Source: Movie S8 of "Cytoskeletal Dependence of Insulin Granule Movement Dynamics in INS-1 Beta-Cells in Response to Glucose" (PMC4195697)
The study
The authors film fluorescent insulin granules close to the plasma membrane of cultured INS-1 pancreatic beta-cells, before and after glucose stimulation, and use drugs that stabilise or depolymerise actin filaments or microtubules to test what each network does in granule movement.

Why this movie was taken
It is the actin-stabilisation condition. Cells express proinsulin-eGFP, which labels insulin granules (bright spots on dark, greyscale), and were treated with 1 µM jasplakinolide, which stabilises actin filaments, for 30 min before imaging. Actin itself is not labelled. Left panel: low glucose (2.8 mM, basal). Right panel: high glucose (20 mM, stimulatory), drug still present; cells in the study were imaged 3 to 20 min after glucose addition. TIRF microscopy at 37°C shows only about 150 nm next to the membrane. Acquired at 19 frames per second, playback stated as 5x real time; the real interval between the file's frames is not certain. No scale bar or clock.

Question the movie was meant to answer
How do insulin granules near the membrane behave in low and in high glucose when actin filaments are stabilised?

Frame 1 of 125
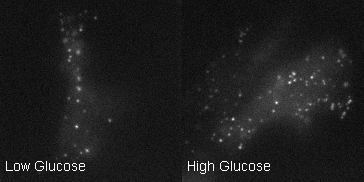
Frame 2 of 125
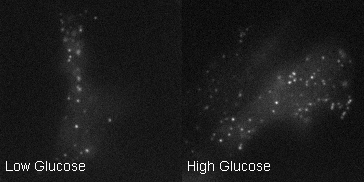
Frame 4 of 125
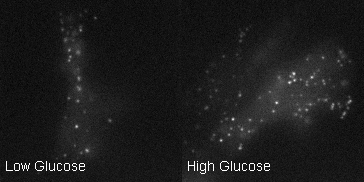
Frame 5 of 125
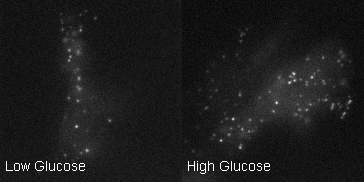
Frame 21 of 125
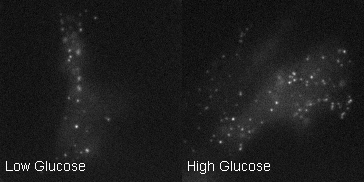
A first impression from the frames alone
A compact labelled body opens into a long-lived broad disc without losing total light. Seen: within about five frames the body loses central brightness, its rim brightens and its total light stays nearly level. The disc then lasts tens of frames, dims, partly recovers and fades late. Neighbouring granules stay sharp. Established: released soluble cargo should disperse, and a granule leaving a 150 nm evanescent field should dim. Neither simple fusion nor simple retreat therefore fits well, because several-fold defocus blur with level light needs illumination deeper than the stated field. Inference: a swelling or flattening compartment (granulolysosome, large endosome or multigranular body), cargo held in a fused but unreleased cavity, or a deep body lit by stray non-evanescent light.

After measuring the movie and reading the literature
Spreading granule disc is probably focus blur
One glowing body in a drug-treated insulin cell spreads into a faint disc while keeping its light, but two neighbours and one body in an untreated cell did the reverse, sharpening into ordinary spots, so it is more likely a granule drifting out of focus than a swelling organelle.

The cause of this event cannot be settled from the files: there is no defocus series, angle series, epifluorescence view or organelle marker. What is seen is one body in one actin-stabilised, high-glucose cell. Its fitted width rises from 1.70 to about 2.6 pixels in five frames while its light stays at about 1150-1330 units, and the disc then lasts about 90 frames with 14% scatter in light. Neighbours stay sharp and the file has no splice. It was already twice as wide as a sharp granule at frame 1, and its rim is only a slight central dip.

The first reader was right that spreading of released cargo does not fit, and that retreat from a strict 150 nm field does not fit. Of the options offered, deep light with focus blur is favoured. Three bodies checked by hand did the reverse, ending as ordinary sharp spots: two in the same region of this cell and one in an untreated low-glucose cell. A swollen compartment has no reason to become a normal granule-sized spot. The disc's own width also goes up and down. Long-lasting discs occur in 3 of 4 other movies, including the untreated one, so discs need neither jasplakinolide nor high glucose. The sharp-to-disc opening itself was not found again.

Some measurements go against a tidy reading. The three reverse events lost about 25-40% of their fitted light on sharpening, rather than keeping it. A strict evanescent field predicts marked brightening, so this still argues for deeper light, but bleaching, haze and fit bias are not separated. The light of the upper pair later halved and came back. In an automatic count only 2 of 7 width-changing tracks in this movie had nearly level light. The defocus model, which places the disc near 0.6 micrometres from focus, fits only somewhat better than a Gaussian. The inverse relation of brightness to width would also follow from swelling with retained cargo.

The source paper excluded out-of-focus granules and shows this cell in Figure 6B without comment; Figure 2B and Table 1 do not address it. Axial exchange of insulin granules is established, as is defocused shape as a depth cue; INS-1 ring fusion is far smaller.

Focus blur with deeper illumination is about 75% likely. Swelling or cluster rearrangement remains possible. No new biology is shown. A modest caution follows: some granules visible in this movie may lie deeper than 150 nm.

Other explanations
Swelling or flattening compartment (granulolysosome, endosome, multigranular body), about 12%: FOR level light, long life, flat profile, 2-3 times the light of nearby granules, defocus fit imperfect, no repeat of the opening found. AGAINST reversible width, movement as a body, three reverse events ending near the diffraction limit. Untested: markers. || Several granules in a cluster separating or rearranging, about 9%: FOR brightness 2-3 granules, neighbouring pair overlaps, S5 (257,39) is such a case. AGAINST no separate sharp spots resolve. || Fused, unreleased cavity, about 2%: over 1 um wide (estimated scale) and wanders about 9 px; INS-1 ring fusion is about 202 nm. || Full fusion with spreading, below 1%: light stays confined for about 90 frames. || Compression, splice or whole-field focus change, about 1%: neighbours stay sharp.

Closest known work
Nearest opened: PMC4195697, same movie: out-of-focus granules named and excluded; event and level light not described. PMC9478610 (opened, passages): arrivals and departures reflect z movement, 82% of appearing granules stay under 1 s; treats departure as leaving a roughly 150 nm field, not blur with retained light. PMC7041438 (opened, passages): defocused spot shape encodes depth near the coverslip; same optics, single molecules. PMC4550233 (opened, passages): scattering and uneven light in objective TIRF, alternating TIRF/wide-field for depth. PMC8083903 (opened, passages): INS-1 ring fusion about 202 nm, kiss-and-stay; different size and label. Seen in search only: PMC12425082, PMC13398080 (crinophagy). PMC6732530 could not be opened. Left as new: nothing biological shown; only a measured example suggesting that deeper granules are visible in these movies.

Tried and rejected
First linker: 0 hits in S8, missed a visible event, zeros discarded. Second returned nothing. Third found the known upper event and, in S8, 7 of 132 tracks changing width, 5 broad-to-sharp; only 2 of 7 had broad/sharp flux ratio below 1.5, which is against general light conservation. It did not flag the main disc or finish S6 and S5, and hits were not checked by eye, so it supports only that width changes are not unique to this body. S5 (257,39) is overlapping granules separating; S5 (72,97) is faint with changing flux; S1 (234,53) falls from 2275 to 1250: none used. Very wide fits of the upper pair after frame 28 are background. My earlier wording, that summed light was almost unchanged throughout, holds only to frame 24.

